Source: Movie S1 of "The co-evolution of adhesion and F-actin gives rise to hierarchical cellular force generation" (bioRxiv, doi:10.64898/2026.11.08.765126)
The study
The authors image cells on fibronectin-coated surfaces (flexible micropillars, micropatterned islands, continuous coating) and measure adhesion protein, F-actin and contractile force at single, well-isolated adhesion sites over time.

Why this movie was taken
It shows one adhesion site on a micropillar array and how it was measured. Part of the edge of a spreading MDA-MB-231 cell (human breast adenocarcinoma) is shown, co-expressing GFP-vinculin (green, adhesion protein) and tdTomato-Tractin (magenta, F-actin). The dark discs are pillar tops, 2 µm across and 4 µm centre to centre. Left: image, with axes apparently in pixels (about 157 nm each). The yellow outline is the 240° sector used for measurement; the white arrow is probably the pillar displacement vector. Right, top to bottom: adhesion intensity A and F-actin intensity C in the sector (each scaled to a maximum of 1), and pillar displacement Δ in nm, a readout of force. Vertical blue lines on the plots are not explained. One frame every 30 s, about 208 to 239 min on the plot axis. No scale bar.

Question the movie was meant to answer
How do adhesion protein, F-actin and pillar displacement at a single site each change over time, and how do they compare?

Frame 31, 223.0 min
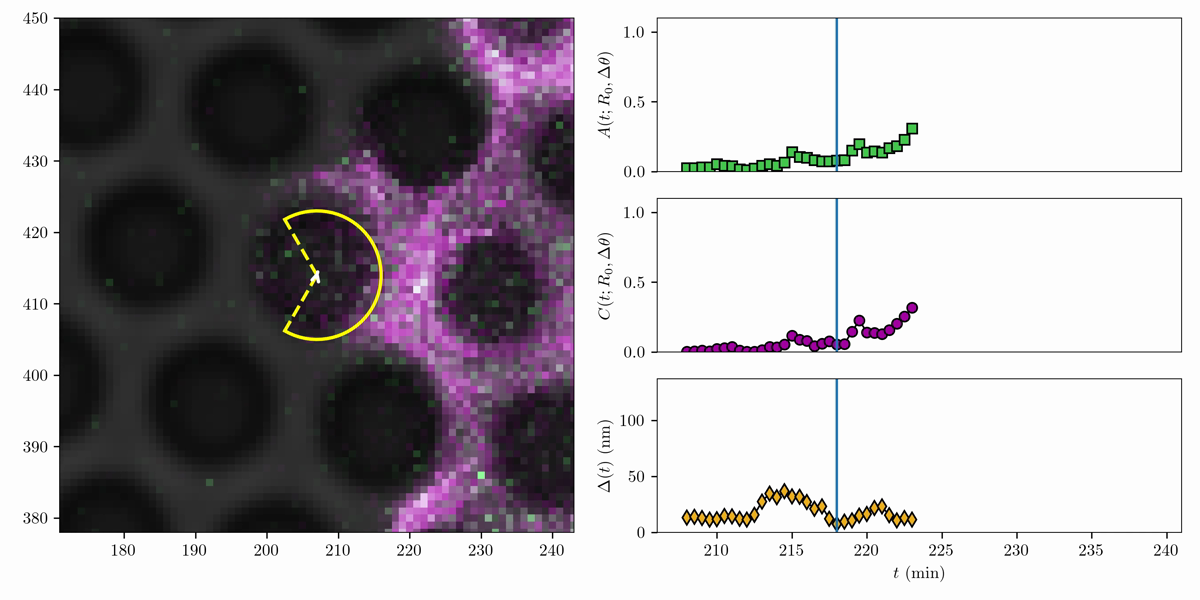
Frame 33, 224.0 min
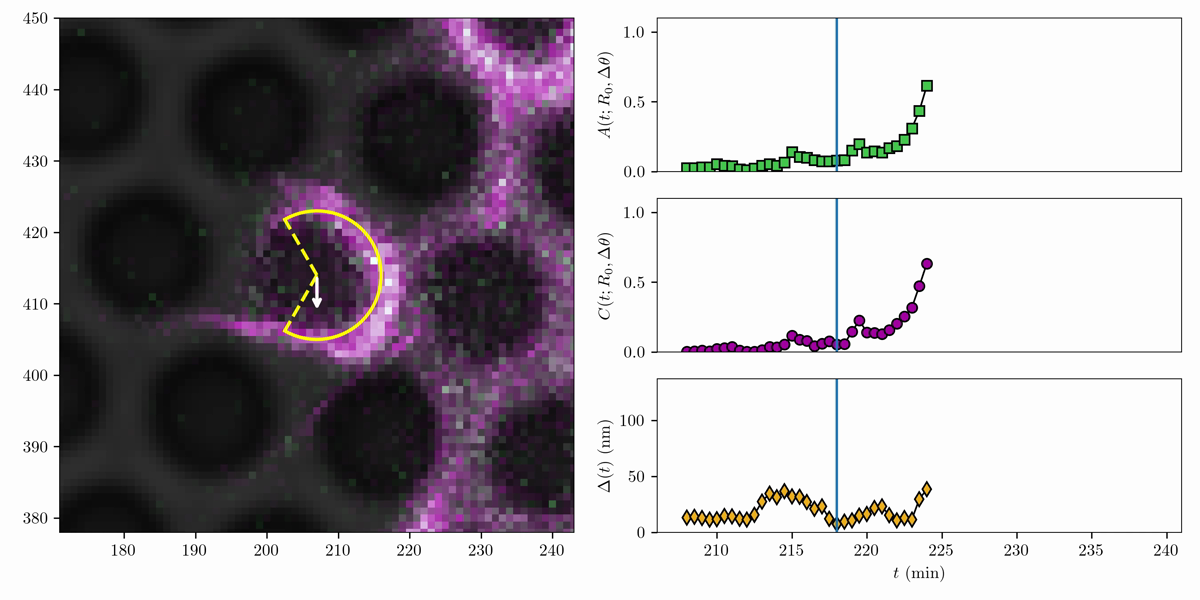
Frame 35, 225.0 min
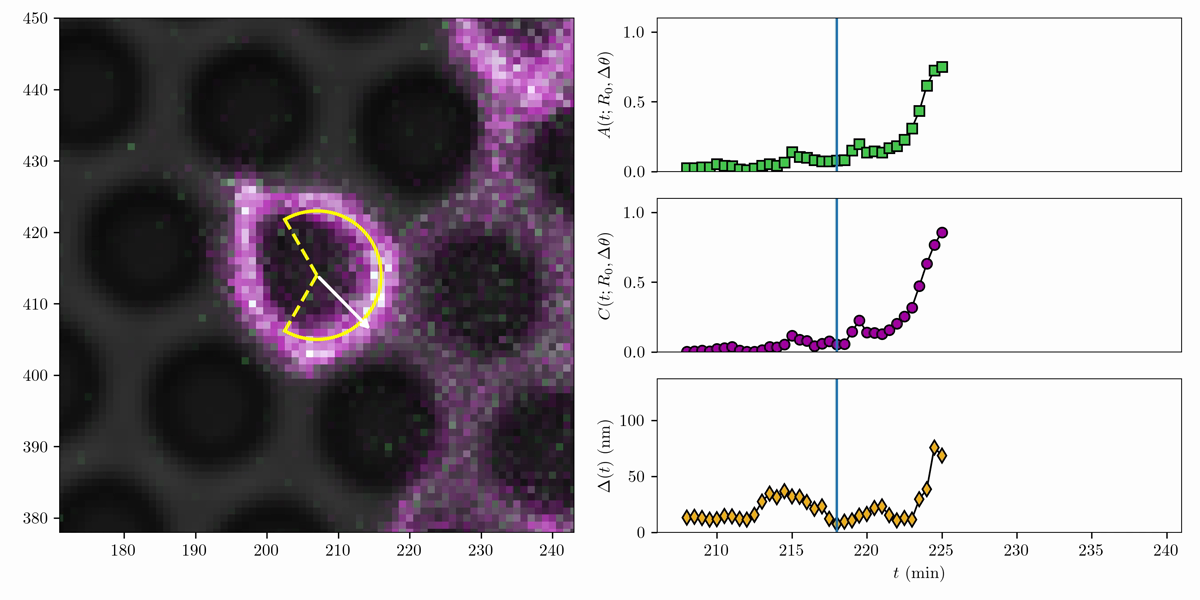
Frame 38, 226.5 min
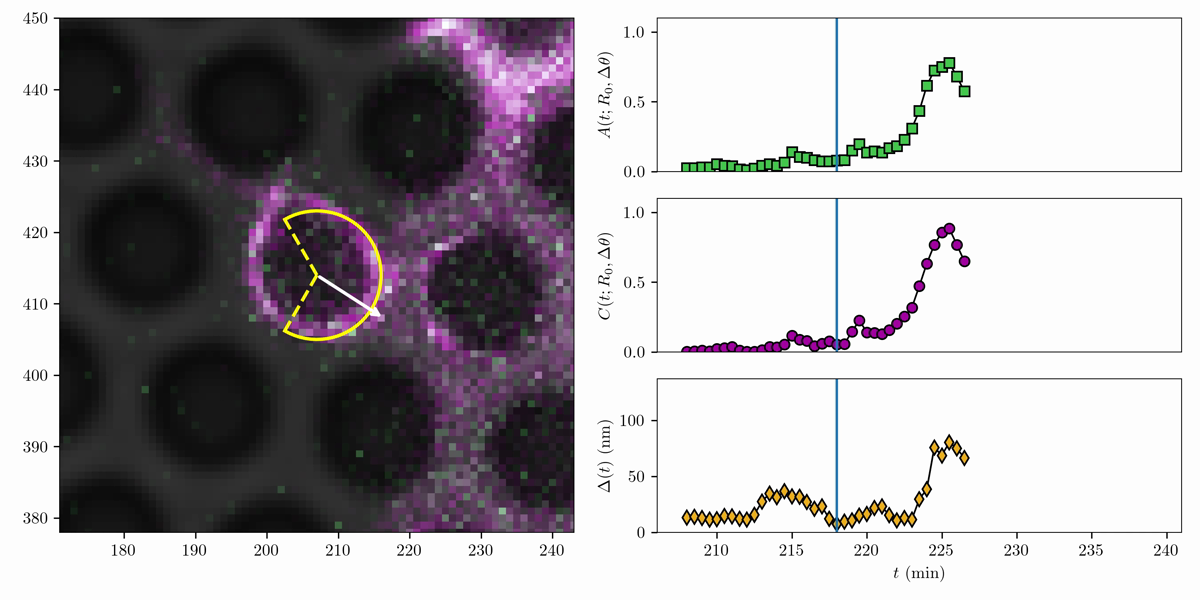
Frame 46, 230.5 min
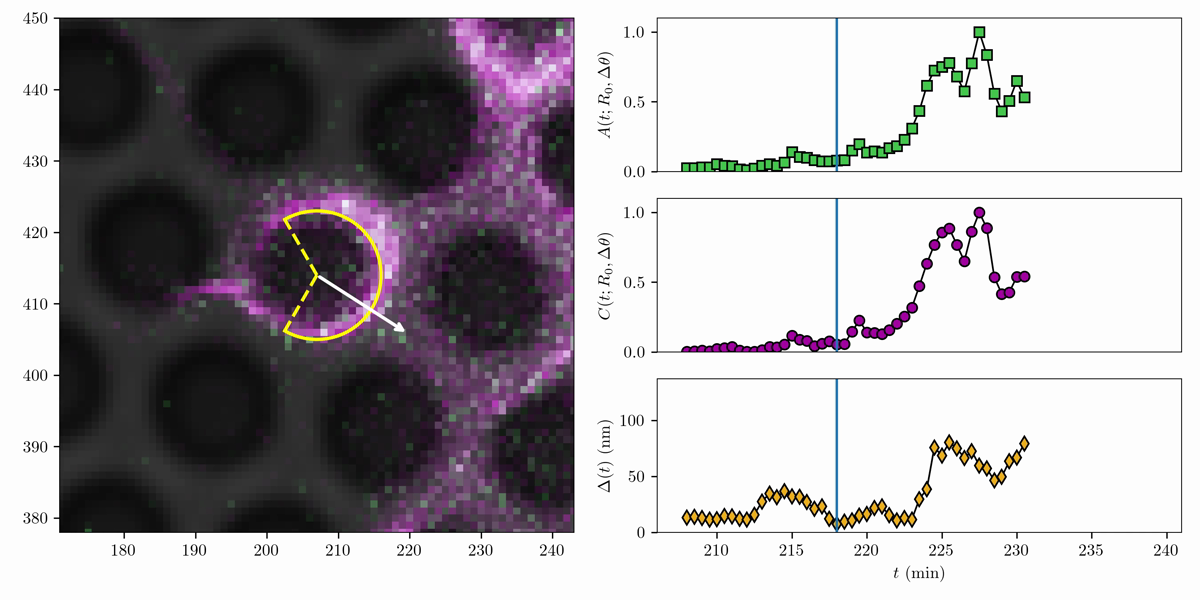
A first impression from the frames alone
Displacement for a given amount of vinculin depends on the adhesion's history. Seen: at vinculin near 0.3, displacement is about 12 nm during build-up (223) but about 54 nm during decline (237). At vinculin near 0.44 it is about 30 nm at 223.5, 50 at 229 and 80 at 234. The largest vinculin signal (227.5) comes with about 60 nm, the largest displacement (about 125 nm, 232) with vinculin near 0.6. When vinculin is rebuilt at 238-239, displacement returns to a low value (33 nm at 0.49), close to the first build-up (39 nm at 0.61, 224). Inference: links are recruited first and loaded later, so load per vinculin rises with adhesion age and may reset when new adhesion is added. Talin unfolding or myosin build-up behind the site could cause this. The movie ends before showing whether a second jump in pull follows.

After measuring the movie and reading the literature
Pillar pull sometimes lags behind adhesion protein
At this adhesion the same vinculin signal goes with less pull during build-up than later, but a clear delayed loop appears at only one of the three force-measured sites whose curves we could check, and the paper's own scatter plots already show it without comment.

Does the same amount of vinculin always go with the same pull? Two things count against a simple yes-or-no rule from this movie. The test the first reader set, one loop direction across sites, failed: a significant loop is present at 1 of 3 force-measured sites. And no cause can be tested, because myosin and molecular tension were not imaged.

What is seen is real. Vinculin near 0.3 goes with 12 nm during build-up and 43-55 nm during decline; near 0.6 it goes with 38 nm early and up to 125 nm later. The vinculin curve is recoverable from pixels and drift does not explain the displacement. But at this site the signed loop area is within noise in every version tried (p 0.15-0.36), and the lag is one frame, vanishing for rim-only vinculin or full subtraction of diffuse vinculin. The early points also swing in direction, and fading of the label is not excluded.

The strong case is the paper's Supporting Fig 1. There pull trails vinculin by about 2 min going up and coming down, and the result survives reading error and stronger noise assumptions. In Supporting Fig 2, where the adhesion nearly vanishes and reassembles, there is no loop or lag.

Between mechanisms, a delayed copy of vinculin fits better than load rising with age at Supporting Fig 1 and ties with it here. Reset on renewal was checked where an adhesion really reassembles: pull per vinculin fell at one re-assembly and rose at the other. F-actin rises together with vinculin at the movie site, so a delay, if real, would come after both; slow contraction or loading is an inference.

The authors plot all this. The inset of Fig 2C is the scatter the first reader asked for, coloured by time, and that of Supporting Fig 1C shows the open loop. Their text calls the relation proportional, and searches found no mention of a delay. The nearest opened paper finds tension and adhesion size related in a state-dependent way with either leading (PMC4491829); vinculin ahead of traction by seconds is known (PMC8009661), and another pillar study found no significant lag (PMC12494029).

What remains is modest: the stated proportionality fails clearly at one plotted site of three. The authors' wider repository could show whether that site is typical.

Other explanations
(1) Proportional plus slow noise, as the authors treat it. 25% as general rule. For: fits Supporting Fig 2, and loop area at the movie site. Against: Supporting Fig 1.
(2) Load per vinculin rises with age and resets on renewal. 12%. For: ratio rises with time at 2 of 3 sites (rank r 0.60, 0.88). Against: 0.03 at the third; delay fits as well or better; no reset pattern.
(3) Diffuse vinculin in the signal. 12% as main cause at the movie site. For: green against magenta has the same slope at the pillar and in nearby cell gaps (0.69, 0.69); full gap subtraction shrinks pixel loop area 0.098 to 0.008 and removes the lag (correlation falls to 0.55); a lower-quantile subtraction also gives lag 0 (areas 0.034 and, projected, 0.003). Against: half subtraction leaves 0.055; the time trend stays (rank r 0.67); gap values probably overcorrect thick cell. Not testable at Supporting Fig 1.
(4) Bleaching or fading of label, which would raise displacement per vinculin with time. Not excluded at the movie site: the paper corrects bleaching only in sequences chosen by eye, and green and magenta in the gaps both fall by about half, 223-238 min, though cell shape changes too. It cannot give the late rise and late fall of Supporting Fig 1.
(5) Drift or rest position. Under 5%.
(6) Pull from the distal part outside the sector or a neighbour: at 232 min a bright distal band coincides with peak displacement (frame 49). Not excluded for that peak; narrowing the sector hardly changes F-actin in Fig S2A, but that does not test the distal part.

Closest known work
Nearest: PMC4491829 (Hernandez-Varas 2015; passages opened). Vinculin tension and adhesion area are related in a plastic, state-dependent way with either leading. Same: tension is not a fixed function of adhesion amount. Differs: FRET tension and area, planar substrate. Left as new: a roughly 2 min delay of pillar pull behind vinculin amount through both build-up and loss, at 1 of 3 sites.
PMC8009661 (Han 2021; opened): vinculin arrives 4-8 s before traction; later force follows with some delay. Seconds and onset only.
PMC12494029 (2025; opened; source's ref 45): pillar traction against adhesion area r 0.67, delay about 10 s, not significant, force first if anything; against a general lag.
PMC11217342 (2024; opened): myosin and pillar traction rise before vinculin falls at optogenetically targeted adhesions; same dissociation in disassembly, induced.
Stricker 2011 (source's ref 25; not opened, not found in searches): the source says it saw a related relation only during initial maturation and force build-up.
PMC3726642: abstract opening only.

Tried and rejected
Tracking the measured pillar in brightfield failed: outline and arrow cover its edge. A first green-to-magenta ratio in the whole cell was invalid (negative values from a gray reference containing cell) and was replaced by gap regions. The projected-axis test inherits the 238.5 mismatch. Supporting Figs 1 and 2 were read by eye because figure files are not in the sandbox; jitter of 0.03 does not change the Supporting Fig 1 result. Per-cycle loops in Supporting Fig 2: areas -0.10, +0.01, -0.01. Rejected: loop area as evidence at the movie site; reset on renewal; a general rule for all sites.

